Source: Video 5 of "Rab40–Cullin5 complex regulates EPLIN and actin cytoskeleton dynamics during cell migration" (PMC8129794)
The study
The authors work with MDA-MB-231 human breast cancer cells in culture. They study Rab40b, a small GTPase with a SOCS box, and its link to the Cullin5 ubiquitin ligase. They compare control cells with cells expressing a Rab40b mutant (Rab40b-4A, SOCS box motif changed) and with cells lacking Rab40a, b and c, and look at migration, adhesions and actin.

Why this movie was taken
It is the control of a set of three movies of the lamellipodia membrane; the mutant and knockout cells are in separate files. The cells are on collagen-coated glass-bottom dishes at 37°C. The caption does not say whether this control is the parental line or the inducible-Cas9 line. Imaging is label-free DIC on a Zeiss LSM 880, so grey levels show optical relief, not a protein. Single panel; 50 images, 3 s apart, about 2.5 min in all. No clock or scale bar is visible in the frames seen.

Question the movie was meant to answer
How does the membrane at the lamellipodia of control cells behave over a few minutes?

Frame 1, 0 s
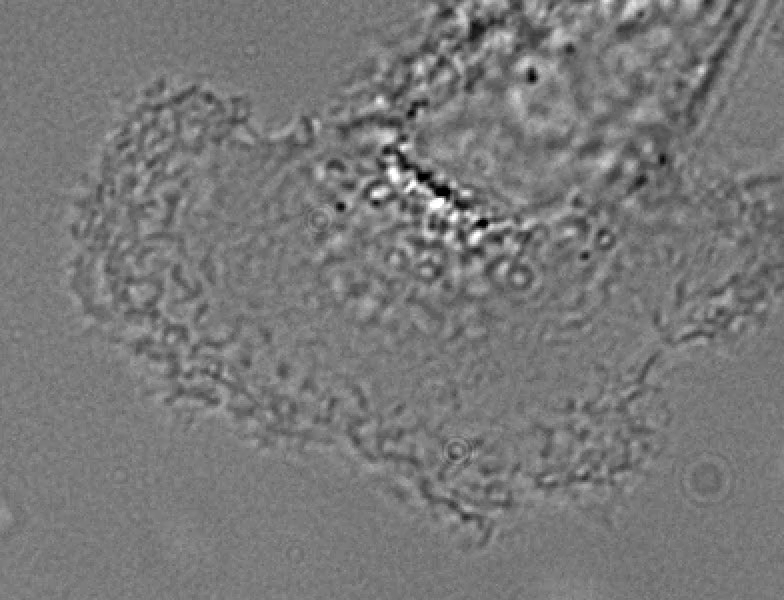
This MDA-MB-231 cell has spread a broad, thin sheet over the collagen, with a textured rim that is probably its lamellipodium. In migrating cells generally, Arp2/3-branched actin polymerises against the membrane at such a rim and pushes it outward. Retrograde flow carries the network back, and integrin adhesions act as a clutch that turns polymerisation into advance. Where the rim fails to stay attached, it lifts and folds back as a ruffle. Rab40b, through its SOCS box, can recruit Cullin5 to ubiquitinate target proteins; the study asks whether this shapes actin, adhesion and migration. This control sets the normal edge behaviour against which the mutant and knockout are judged.

The cell already has a wide protrusive front, since the rough band follows most of the sheet's free margin; its short ridges suggest small ruffles or uneven membrane. Behind it lies a smoother, flat lamella with few resolvable organelles. The thick cell body holds a large, smooth oval region, probably the nucleus, and round vesicles cluster at its lamella-facing border, where the strong relief suggests a steep change in thickness or dense organelles. One still frame cannot show whether the edge is advancing, ruffling or retracting.

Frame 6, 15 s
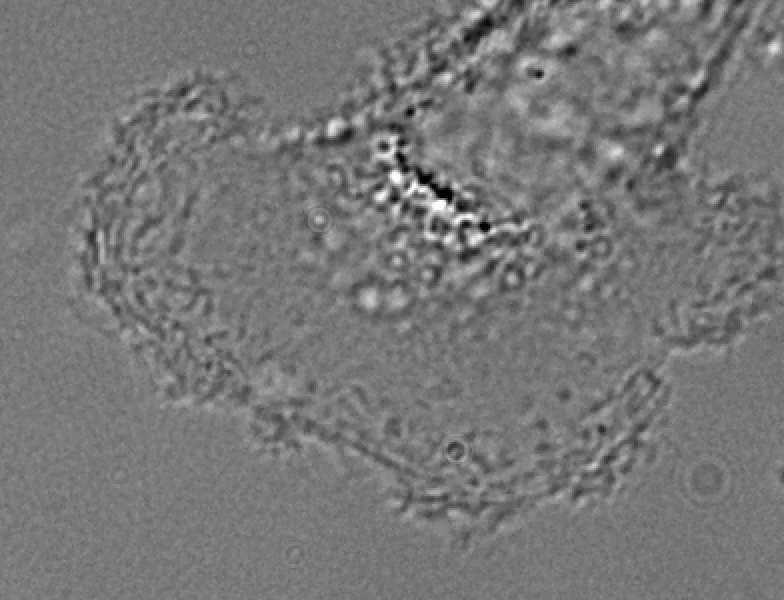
The lamellipodium is sending its membrane folds rearward without gaining ground. Short, scattered ridges at the rim give way within 15 s, along the left side and lower margin, to longer folds running roughly parallel to the edge, and these folds move inward from the margin by about a tenth of the rim's width every 3 s. The small pointed projection at the lower tip broadens and loses its shape, while the left margin sits level or very slightly further in. A steady inward movement all along a nearly still edge fits actin polymerising against the membrane while retrograde flow carries the network back, with weakly held membrane folding as it goes. In other cells, adhesions engage this flow as a clutch and turn it into advance (PMC7407199). DIC shows the moving membrane relief but neither actin nor adhesions, so that link is inferred.

The smooth lamella and the nucleus stay almost in place, so the fast activity is confined to the rim and the vesicles. Beside the nucleus, individual granules shift between frames and two pale, round bodies become distinct by 12–15 s at the lamella side of the cluster. They could be endosomes or macropinosomes moving in or simply coming into focus; their origin at the ruffles was not seen.

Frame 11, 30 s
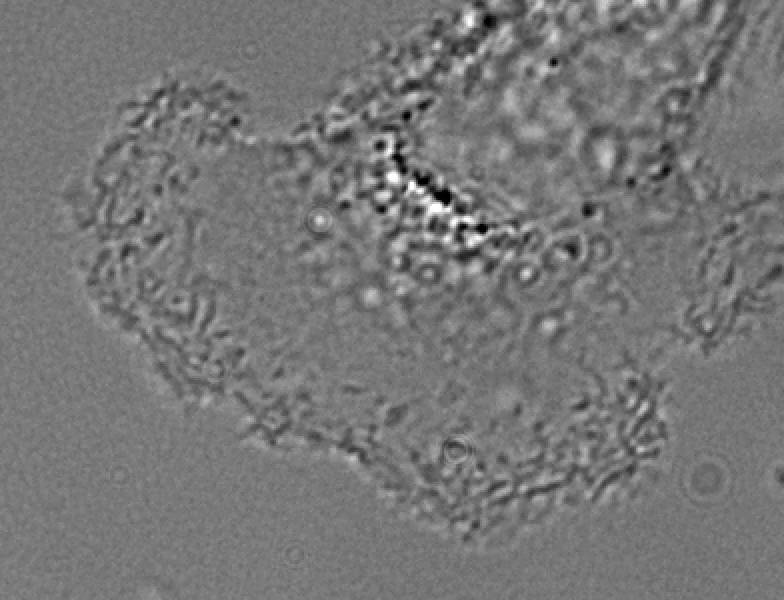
The lamellipodium keeps moving its folds rearward while the cell's outline changes little, so assembly at the edge and inward movement are close to balance. The long folds along the left and lower margins break up into short ridges, and at about 18–24 s some ridges at the lower tip and upper-left corner point outward; by 30 s the texture at the lower-right corner reaches further back into the sheet. A fold's shape changes so much in 3 s that it is hard to recognise by eye, yet the pattern as a whole still shifts inward between images and slows as it enters the lamella. This is the behaviour expected if ruffles ride on rearward-flowing actin, although the actin is unseen. The left margin draws in slightly overall despite local bulges, so these are brief, local pushes rather than a coordinated advance.

The lamella and nucleus nearly hold their positions. Of the two pale bodies beside the vesicle cluster, one fades by about 21 s, so leaving the focal plane is as likely as transport. Dark granules on the cluster's far side regroup within seconds, consistent with organelle movement, perhaps along microtubules.

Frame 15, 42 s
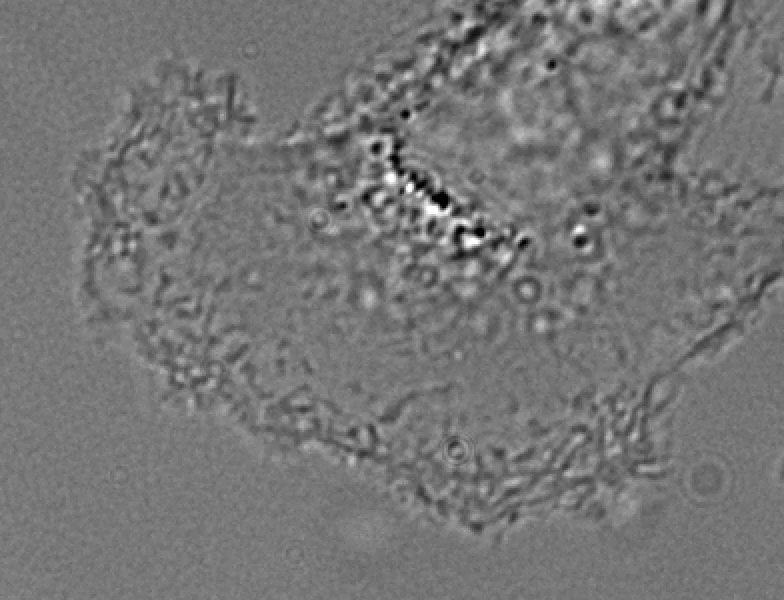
The lamellipodium now makes its clearest local gains, though still without a general advance. The upper-left lobe pushes out short, uneven points and by 42 s stands further out than at any earlier time, while the left margin gives ground slightly. Between the lower-right corner and the rough patch on the cell's right flank, the indented margin fills in modestly from about 36 s. By 42 s a narrow, nearly straight line spans it. A thin strip of membrane remains outside this line, and it already lies further in than at 39 s, so it is probably a long fold just inside the margin rather than the margin itself. Neighbouring stretches of rim therefore act independently, as when actin assembly and adhesion are set locally.

A curved fold inside the lower margin moves steadily deeper into the sheet from 36 s, so a ruffle further back is also carried rearward. Beside the nucleus, one ringed vesicle drifts slowly toward the lamella, partly because the nucleus and vesicle cluster begin to shift that way together. A high-contrast granule appears at 42 s beyond the cluster's right end; other bodies change contrast together, so a small focus shift may contribute.

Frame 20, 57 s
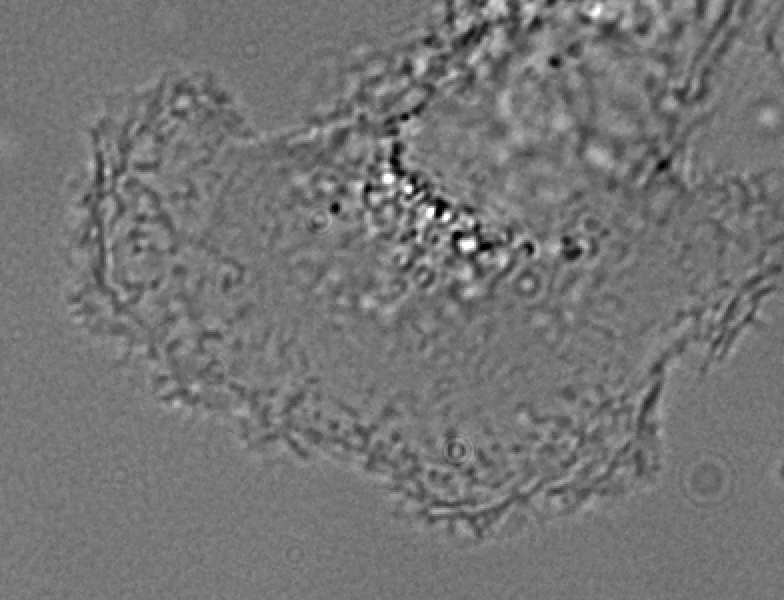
The lamellipodium gathers into long folds and regains ground along its left margin. That margin, furthest in at about 45 s, sprouts short outward points by 54 s and by 57 s lies slightly beyond its starting position, with a long, nearly continuous fold along it, just inside the outermost membrane lower down. A similar fold forms inside the lower tip. The folds are probably ruffles: actin keeps pushing, but weakly anchored membrane lifts or buckles. Their organisation along the edge suggests neighbouring stretches can briefly act together.

Elsewhere the upper-left lobe loses its points, rounds off and draws in slightly. The straight fold across the right-hand notch sweeps inward through 57 s while new ridges form outside it, so here the fold moves back while the margin still holds most of its gain. The curved fold inside the lower margin fades after travelling inward.

Beside the nucleus, the ringed vesicle shows no continued movement toward the lamella, so its earlier drift was probably not sustained transport. The granules beyond the cluster regroup locally; wobbling, rotation or focus could explain this.

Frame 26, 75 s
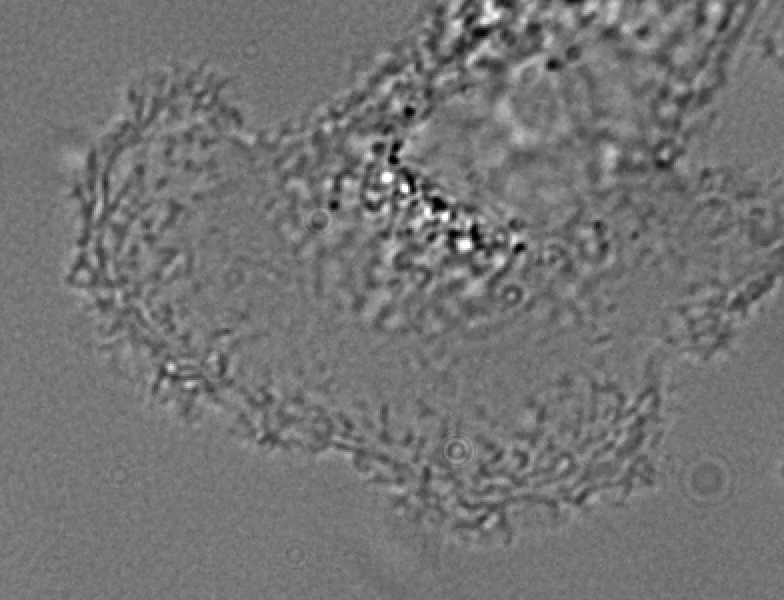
The lamellipodium keeps cycling its folds while most of the cell's outline stays put, and the upper-left lobe goes back from withdrawing to pushing. That lobe, rounded at 57 s, is fringed with short outward points by 75 s and sits slightly further out, probably through renewed local actin assembly. A pointed projection at the left margin peaks near 66 s and then shortens. The long fold at the lower tip breaks up by 63 s and its pieces move on inward, so the tip makes new folds as old ones leave. Along the lower-left margin, folds tighten into a narrower band at 66–72 s without a clear gain in ground. At the right-hand notch the fold has moved well into the sheet, and from about 66 s the margin itself draws back; its faint edge at 75 s leaves the exact amount uncertain.

The nucleus and vesicle cluster now shift together toward the cell's left side, a small movement beside that of the rim. The ringed vesicle creeps a little further lamellaward, then appears to jump sideways toward the cluster between 72 and 75 s, as motor-driven organelles can. The granules beyond the cluster spread into a row, then fade; a focus shift probably contributes, since other contrasts change at 75 s too.

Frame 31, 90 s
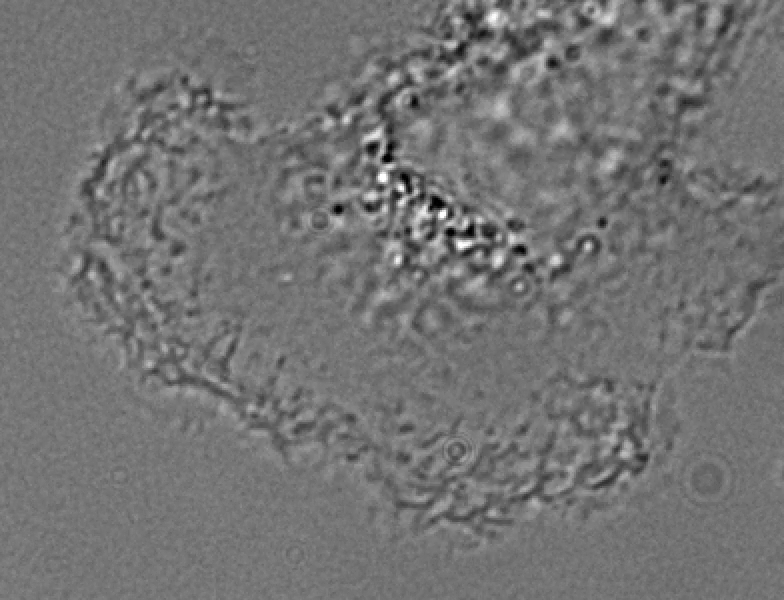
The lamellipodium continues to fold and pass its folds inward, with the strongest reorganisation now along the lower-left margin. From about 81 s its scattered ridges draw into long folds parallel to the edge, and by 87–90 s these form a nearly continuous band, while short ridges behind it point into the lamella. Probably actin is still pushing membrane that adhesions hold only partly, so the sheet buckles over a long stretch; the inward ridges could be small ruffles or actin-rich ribs, which DIC cannot separate. The upper-left lobe loses its crisp fringe and its main fold comes to lie further in, but its outer margin does not draw back: the fold has moved rearward while the lobe keeps the little ground it gained. On the right flank, the rough patch smooths to a thin edge by 90 s without clearly retreating, suggesting its folds flattened.

Beside the nucleus, the ringed vesicle barely moves, so its earlier sideways jump was not the start of sustained transport. Beyond the cluster, a beaded row reappears at 87 s and resolves into two bodies at 90 s; organelle rearrangement and focus could both contribute.

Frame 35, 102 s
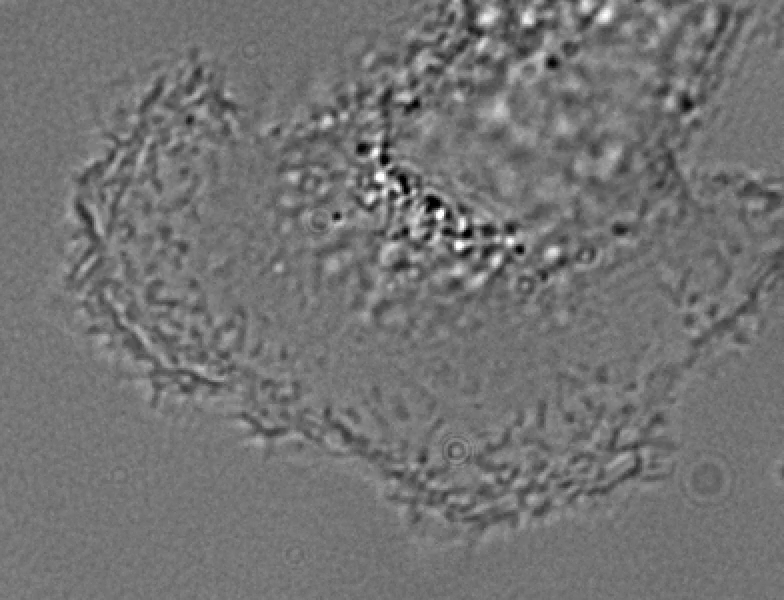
The lamellipodium pushes again at the upper-left lobe, without a general advance. From about 93 s its rounded end becomes pointed, it steps outward by 96 s, and it holds this ground to 102 s, with ridges running toward the tip; the adjoining left margin also gains slightly. Renewed local actin assembly is the likely cause. Because the lobe did not fall back between 75 and 90 s, its pushes now add up. The lower tip holds its ground, while short points extend from the lower-right corner.

The nearly continuous lower-left band breaks into separate segments by 102 s, and its folds move inward by about an eighth of the rim's width every 3 s, slowing as they reach the lamella. One inward ridge behind the band persists throughout and drifts more slowly the same way. This is rearward flow of the folds; that actin moves with them is probable but unseen. The diagonal edge bordering the right-hand notch is distinct again at 99–102 s and slightly further out, so renewed gain and better contrast both contribute.

Beside the nucleus, a dark granule beyond the cluster creeps away from it, perhaps by microtubule transport, while most of the cluster jostles and drifts slowly with the nucleus toward the cell's left side.

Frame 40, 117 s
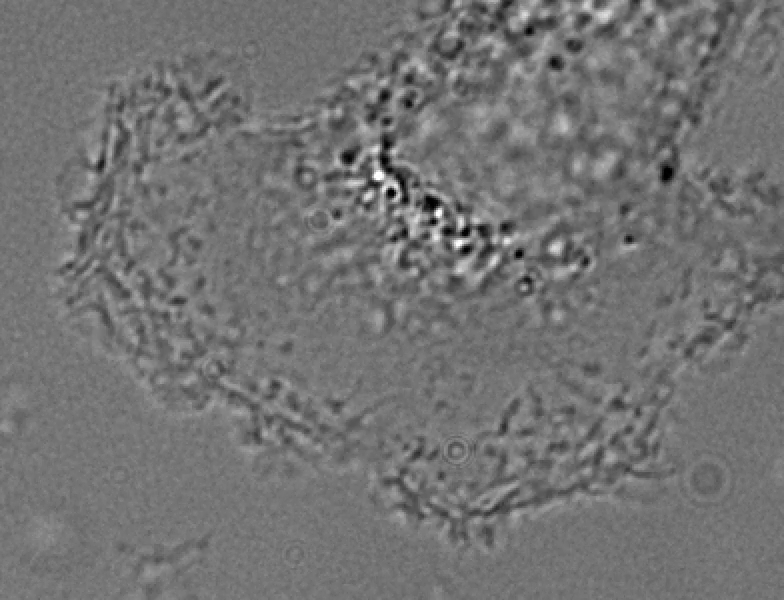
The lamellipodium broadens its upper-left lobe: the point at 102 s flattens as the lobe's outer-left shoulder fills out, while the lobe's outer margin keeps the ground it gained. By 111 s a smooth fold rims this rounded shoulder, and by 117 s the lobe is squared off and fringed with short points. Its second clear step outward has therefore lasted, and protrusion has spread sideways from the tip. Actin assembly probably rose next to the tip, although sideways membrane redistribution could look similar.

On the right flank, the diagonal edge joins the lower-right corner more continuously from about 108 s, then roughens into a band of ridges by 117 s. Ruffling has probably spread across this notch, with little further gain in ground. The lower tip again holds, sprouting short points.

Beside the nucleus, a large dark-centred, ringed body becomes distinct within the vesicle cluster from about 108 s; a vesicle swinging into focus is as likely as transport. The dark granule beyond the cluster barely moves after about 114 s, so its earlier creep was not sustained.

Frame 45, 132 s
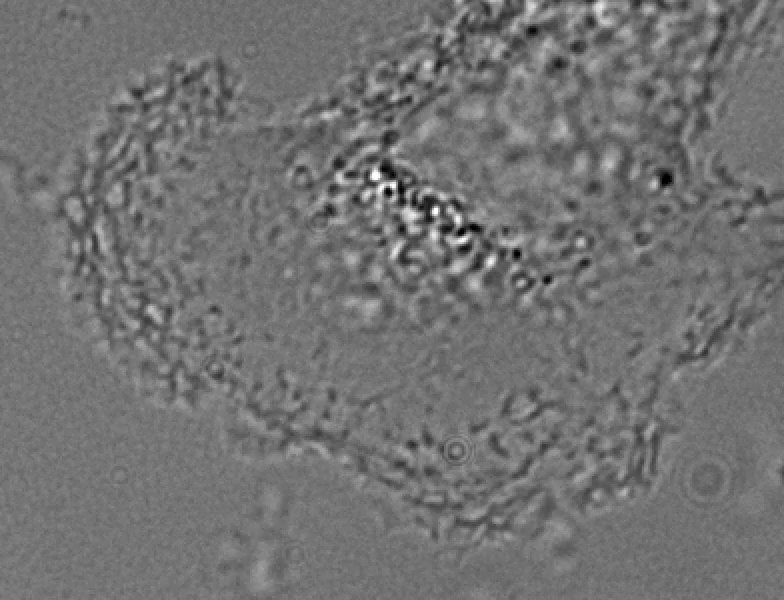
The lamellipodium now organises its folding along the whole left side, in waves that travel inward from the edge. By 120 s both the upper-left lobe's shoulder and the lower-left margin carry several folds parallel to the edge. On the shoulder these give way to a single continuous fold at 123 s, which then breaks up as it moves in. By 132 s a broad ruffled band follows a smoother, rounder margin, and the shoulder has gained some ground. Probably actin assembly rose along this stretch, filling in between the earlier pushes, while weakly anchored membrane kept buckling.

Pale, rounded patches appear at the left margin from about 123–126 s, and the clearest of them moves inward at about the same pace as the folds. It could be a ruffle curling into a cup or a forming macropinosome, but closure is not seen. Its speed suggests it is carried by the same rearward movement.

The lower-right corner blunts as parallel ridges gather there, while the rough band across the right-hand notch breaks up, so its ruffling was temporary. Beside the nucleus, the dark-centred ringed body keeps its place in the cluster; contrast changes around it at 132 s probably include a focus shift.

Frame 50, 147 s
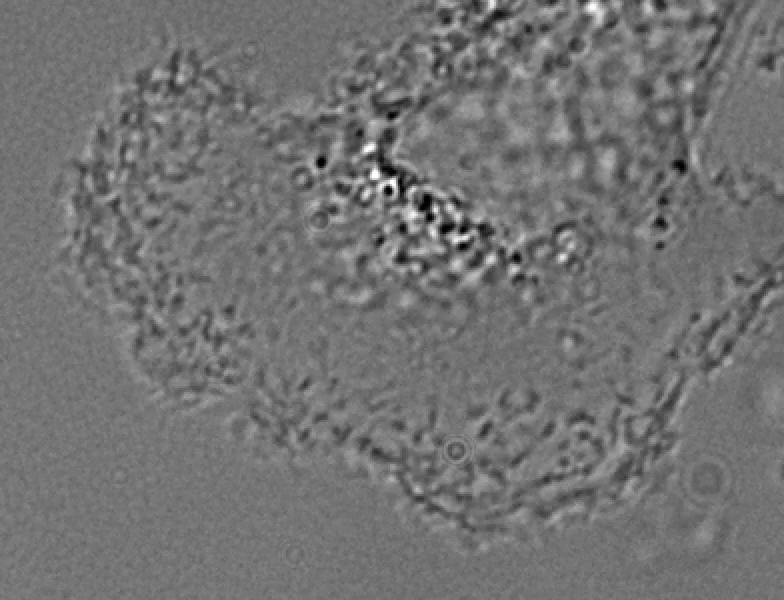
The lamellipodium ends the recording still folding, with a last local push at the upper-left lobe. That lobe loses its flat end and reaches its furthest point by 144–147 s, probably through a third round of local actin assembly about 50 s after the step at 93–96 s. The left margin below it meanwhile draws back part of its gain, so neighbouring stretches still act separately. The lower tip sharpens at 135–138 s as a long, crisp fold forms from it toward the lower-right corner; by 144–147 s several parallel folds lie inside a rounder margin, as expected when folds form at the edge and move inward. A similar fold on the lower-left margin breaks into short ridges over the same period. The edge across the right-hand notch again runs continuously into the lower-right corner and now lies slightly outside its earlier positions.

The left margin's pale patch fades among the inward-moving folds without visible closure.

Beside the nucleus, the dark-centred body keeps its place in the cluster, while granules at the far side line up in a row, by transport or focus. The nucleus and cluster have shifted together toward the cell's left side by roughly a fifteenth of the nucleus's length since 0 s. In this control cell, then, rapid rearward ruffling coexists with a slow, local gain.

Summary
This MDA-MB-231 cell keeps a wide lamellipodium around a smooth, flat lamella, with nucleus and vesicles behind. In migrating cells generally, branched actin pushes such a rim outward, retrograde flow carries the network back, and adhesions convert the push into advance; poorly held membrane lifts as ruffles. Here the rim is a conveyor of folds: from 0 to 147 s, along nearly the whole free margin, folds form at the edge and move inward by roughly a tenth of the rim's width every 3 s, slowing about threefold as they enter the lamella. The edge itself moves far less. The lower and lower-left margins roughly hold. The left margin draws in to 45 s, gains by 63 s and gives part of this back at the end. The upper-left lobe steps outward at about 39–42, 93–96 and 141–147 s; the first step is partly lost, the second is kept, and the lobe ends about half a rim's width further out. The visible sheet grows by about 5%. The right-hand notch fills modestly at 36–60 s, draws back by 66–78 s and fills again from about 100 s. The nucleus and vesicle cluster shift together toward the cell's left side by about a fifteenth of the nucleus's length. Actin and adhesion were not imaged, so their roles are inferred.

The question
In this control cell, the lamellipodial membrane ruffles continuously and its folds travel rearward, while the margin pushes and withdraws locally with a slow net gain, mostly at the upper-left lobe. A fold's shape changes within seconds, but traces along lines across the rim can be followed inward for 30 s or more. Rearward movement exceeds the edge's net gain more than tenfold; if folds report actin flow, little of the polymerisation becomes advance. The same pattern, constant ruffling with extension exceeding retraction, is reported for other control MDA-MB-231 cells in DIC (PMC12752515). Compare 0 and 147 s for the lobe and nucleus, and 39–57 s at the notch for a fold moving in. The movie answers the question well for one cell over 2.5 min, but without a scale bar speeds are only relative. It cannot by itself show what Rab40b or Cullin5 does.

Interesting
1. Folds move inward fast in the outer rim and slow sharply at the lamella. This could mark the boundary where fast lamellipodial flow meets slower, adhesion-coupled lamella. The slowing is certain; its cause is not, because folds may move differently from actin. In B16-F1 melanoma cells, labelled actin travels from edge to lamella in about 13 s (PMC7407199). LifeAct speckles with paxillin would test it.

2. The upper-left lobe steps outward three times, about 50 s apart, keeping most of its later gains. This could reflect cycles of actin assembly and adhesion. The gain is fairly certain; rhythm is not, from three steps. Later work places Rap2, a target of Rab40–Cullin5, on retracting ruffles, where its loss lengthens retraction (PMC12752515), so step size and retention are worth comparing in the mutant.

3. The nucleus and vesicle cluster drift together toward the cell's left side, where the lobe and shoulder also advance. The cell body may be following its front. Other margins hold still or move outward, which argues against stage drift, but there is no fixed landmark on the dish. A longer recording with fiducial beads would settle it.

